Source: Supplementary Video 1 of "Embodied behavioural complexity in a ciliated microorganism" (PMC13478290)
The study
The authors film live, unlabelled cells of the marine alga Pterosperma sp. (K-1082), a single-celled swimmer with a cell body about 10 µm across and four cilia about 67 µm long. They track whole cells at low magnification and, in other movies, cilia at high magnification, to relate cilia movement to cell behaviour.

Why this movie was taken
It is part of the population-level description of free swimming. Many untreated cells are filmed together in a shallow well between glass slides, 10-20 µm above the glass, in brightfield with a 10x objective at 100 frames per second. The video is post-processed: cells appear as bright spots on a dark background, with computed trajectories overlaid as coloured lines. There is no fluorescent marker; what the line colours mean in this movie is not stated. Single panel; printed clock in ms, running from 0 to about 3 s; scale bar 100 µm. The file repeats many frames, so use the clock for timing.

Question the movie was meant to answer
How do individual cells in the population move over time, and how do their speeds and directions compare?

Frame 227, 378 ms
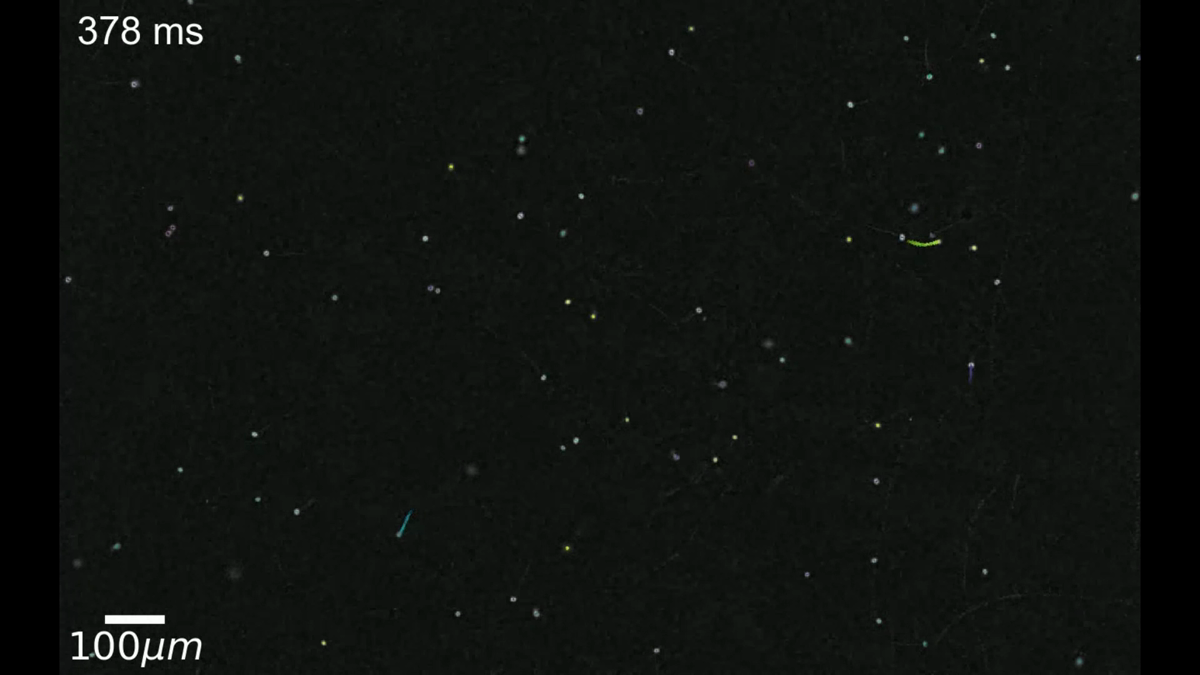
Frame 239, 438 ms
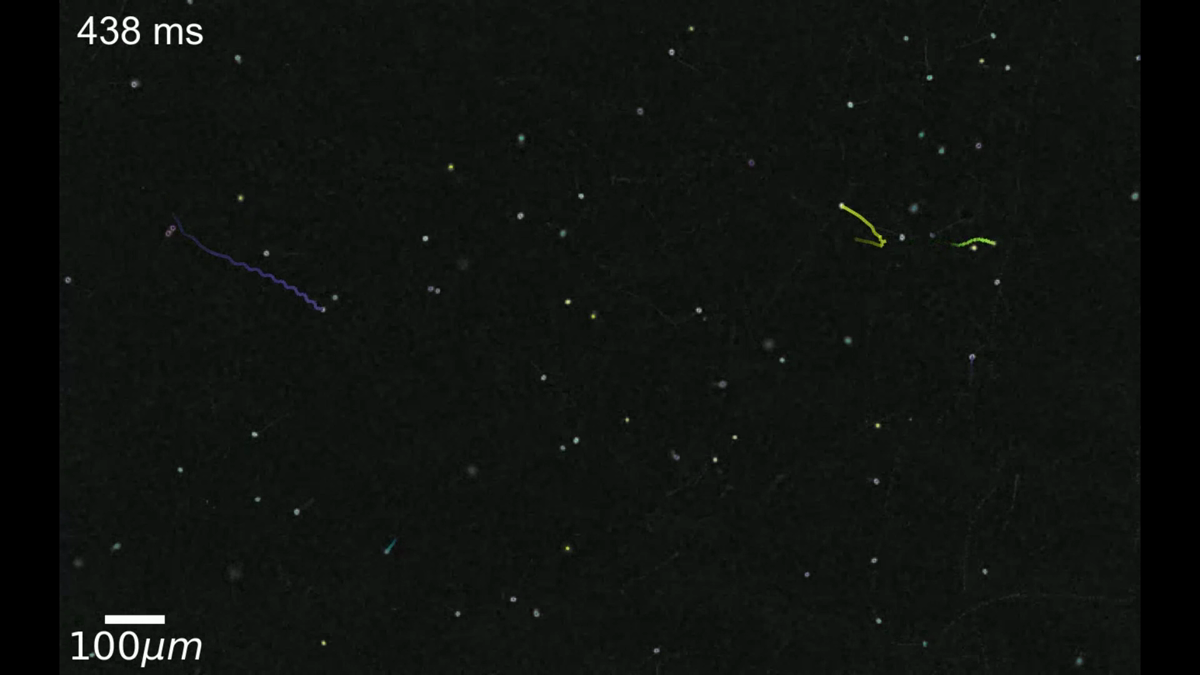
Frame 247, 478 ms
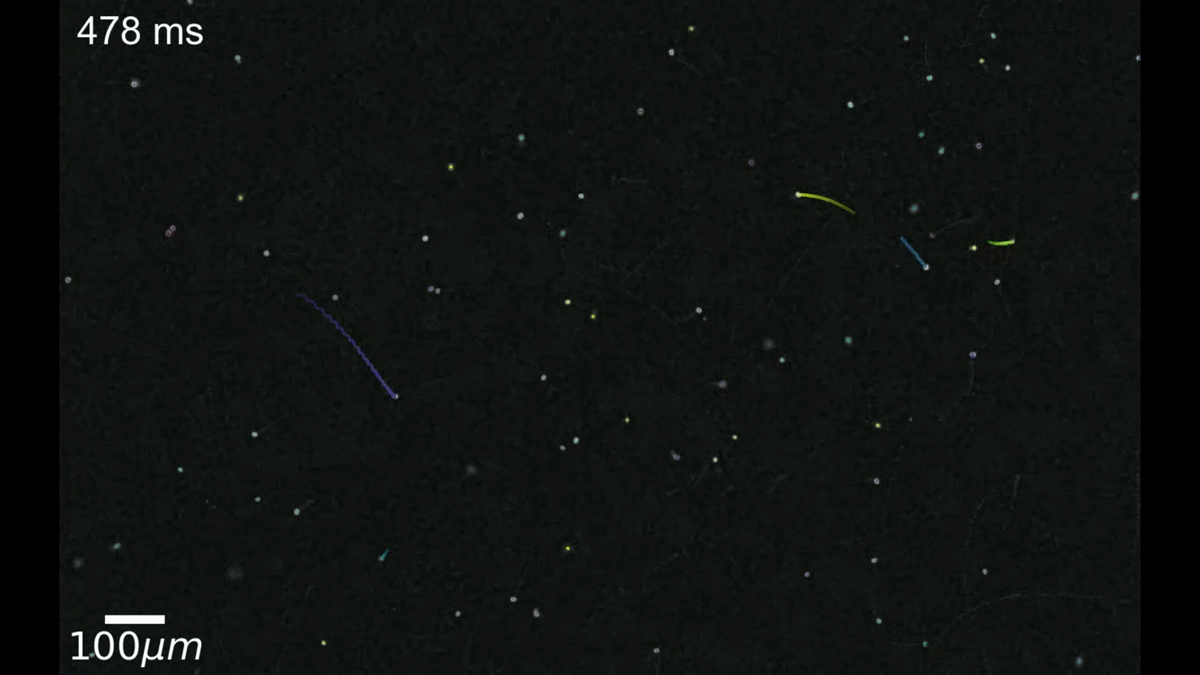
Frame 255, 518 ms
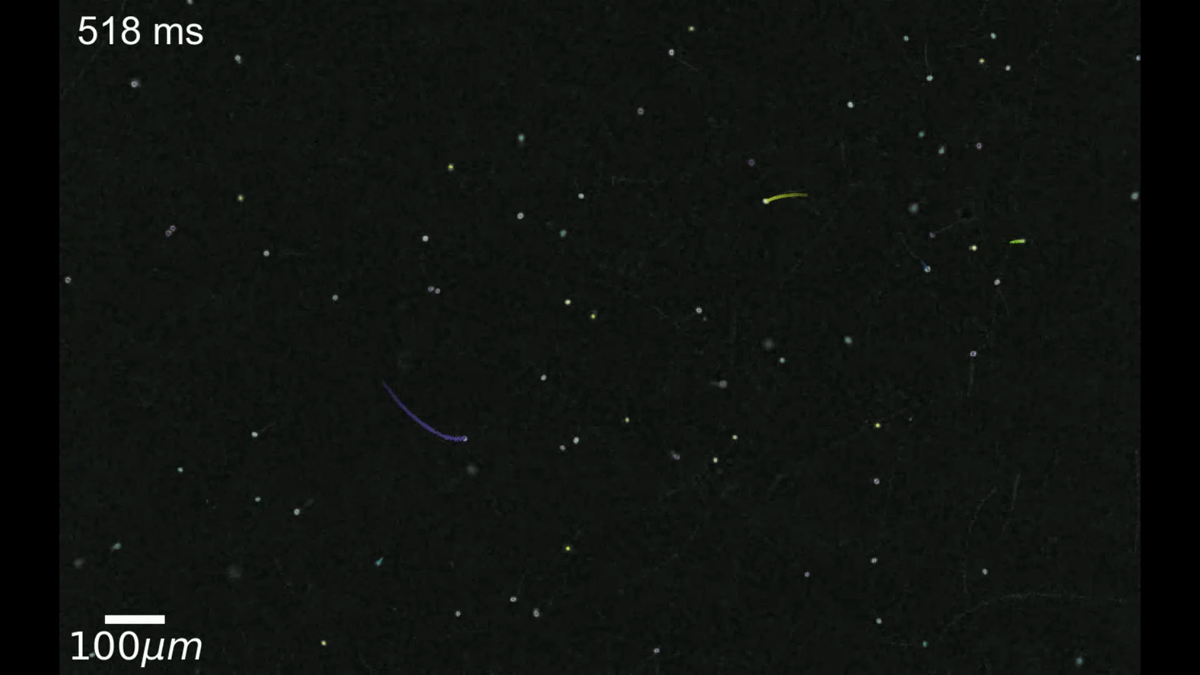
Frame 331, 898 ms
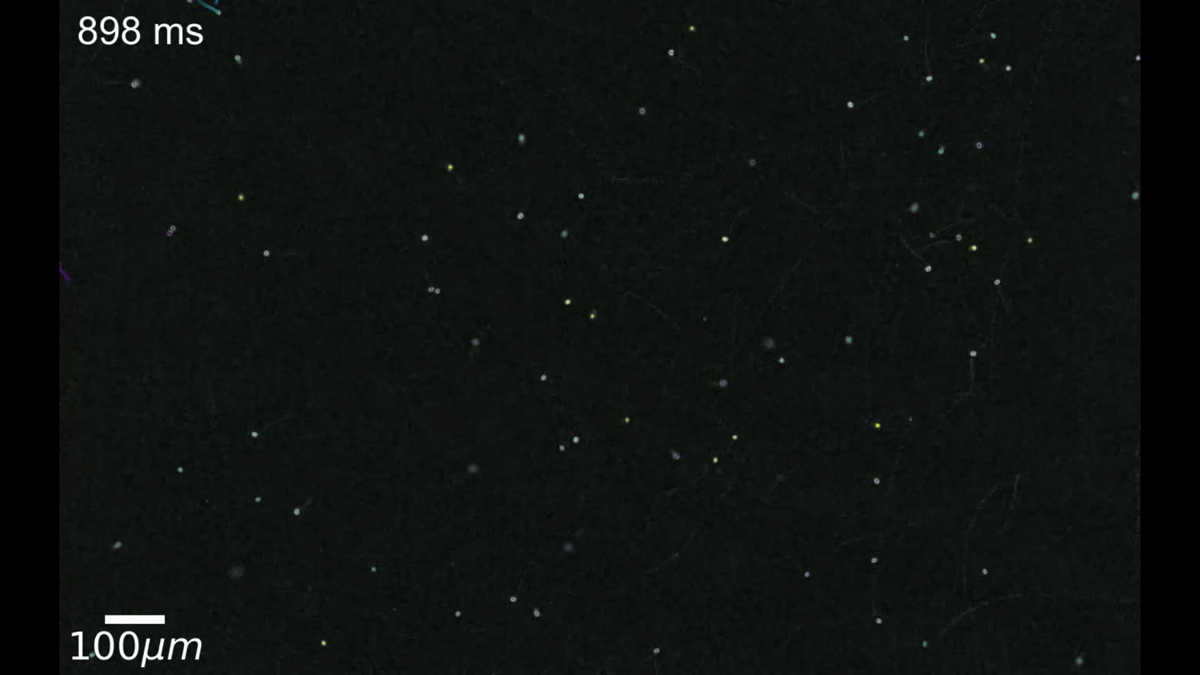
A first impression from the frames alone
Burst speeds may follow one common decay curve: fast onset, then a smooth multi-step fade to rest. Shown: unrelated cells peak within a step or a few steps at about 6-7 mm/s by the clock, then lose speed progressively, halving over very roughly 40-80 ms of clock. Examples are about 7 to 5.5 to 3.6 to 1.8 to 0.5 mm/s in one cell and 6 to 3 to 0.9 to 0.5 mm/s in another. Known: viscosity stops a body this small almost at once, so the fade cannot be coasting. Inference: an internal quantity that sets thrust, such as a relaxing calcium or second-messenger signal, recruitment of beating cilia, or gradual cilia opening, may run down after each trigger with a similar time course. That would be an excitable motor pulse rather than an on/off run. Abrupt stops and re-accelerated runs show that it is not the only mode.

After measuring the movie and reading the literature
Gradual swim fades, but no shared decay time
Cells of the alga Pterosperma slowed gradually in the 16 swims measured, but at widely different rates rather than on one curve; the movie's printed clock is probably about ten times too fast, and the paper already links slowing to a shift towards faster, shorter cilia waves.

Pterosperma cells rest for about a minute, then swim for a second or two. The first reader proposed that swims share one decay curve set by an internal signal. That claim needs matching decay times, a matching shape and a measured signal. The first two came out against it, and the third cannot be tested here.

Decay constants in 16 hand-chosen fades run from 3.8 to 21.9 displayed steps, even with errors widened for serial correlation. An exponential fits better than a line in 11 of 16, a line in 4, with one tie. Only 10 of 16 were followed to near rest. The launch is also less abrupt than claimed: in 7 launches the rise took 3-7 steps, shorter than the fall to half in only 4; the fall to 10% was longer than the rise in all 5 that reached it.

What stands is gradual slowing over many steps. Vertical swimming may distort some runs, since brightness fell by more than a fifth in 3 of 16, but most cells end visible at a fixed place.

The quoted speeds are probably ten times too high. By the printed clock 16 of 16 peaks exceed the fastest swimming in the paper's population histogram; with 100 ms per step none does. One cell's trail also shows several wiggles inside one step, though a count in six others was not informative. At the stated 100 fps, every tenth frame seems to be shown. The fades then last 0.4-2.2 s, in line with the paper's example trace.

Cilia are visible only in other movies. Three of four swim clips measured show a strong fade. In both clips with a frequency plot the cell slows as frequency ends near 200 Hz, and the supplement states this link. Against a simple reading, clip 1 loses speed most steeply at a mode transition with brief power near 50 Hz. Carrying this cause over to the fades in Video 1 is inference.

The source plots one such fade in Supplementary Fig. 2c, and also shows near-steady speed over the ~50 ms after a reorientation, so not all swimming is fading. In Pyramimonas octopus, entry into stop relaxes in 640 ms by switching off flagella in turn.

What remains is small: the spread of fade times in 16 runs, not reported in the parts I read. The authors' 100 fps tracks could show how common it is. The clock should be checked.

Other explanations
1. One universal decay time: contradicted by the 5.7-fold spread in 16 fades. About 2%.
2. Loss of beat frequency as the main cause: against, frequency rises overall in 2 of 2 clips and falls for long only after the body stops in clip 3; for, the brief 50 Hz episode in clip 1. About 10%.
3. Swimming out of plane: against, 10 of 16 cells end at a fixed spot and still visible; for, head brightness drops by more than 20% in 3 of 16 (fast purple 0.65, passer 0.69, D 0.74). No 3D track exists. Main cause about 8%, contributing in some runs more likely.
4. Stepwise opening of the cilia: against, one filament through the fade in the clips seen. About 5%.
5. A slow internal signal such as calcium upstream of the beat change: not tested by any movie here; it does not exclude the best explanation. Cannot tell.
6. Tracking or frame repeats: heads re-measured from pixels, repeats skipped; bad links existed and were removed by hand. About 3%.

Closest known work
PMC7616082 (opened at search passages), Pyramimonas octopus, eight flagella. Same: starts in tens of ms, slower entry into stop (640 ms, near our corrected median of 0.8 s), excitable motility. Differs: tanh profile there; slowing by switching off subsets of flagella; here a bundle that stays together in the clips seen, and corrected launches take 0.3-0.7 s. PMC9683786 (opened by word search, no matching passage): motility states of Chlamydomonas and Pyramimonas. PMC13478290 (source, opened): one fade plotted. Left as new: only the spread of fade times across 16 runs.

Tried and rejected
Collapse after dividing by peak: wide fan. Peak speed against half-time, 22 fades: Spearman 0.20, p=0.37. Sub-step wiggles as clock evidence in 7 cells: clear in only 1. The automatic tracker made false chains between still cells; choice of 16 was by hand and favours long fades; very short runs (L, M, N, O in a check, constants 1.2-3.6 steps) and P were left out, and four of them would widen the spread. Not done: formal two-state switching model, 3D tracks, calcium test (not possible here). Video 3 clip 1 scale bar was misread, so only ratios are used.

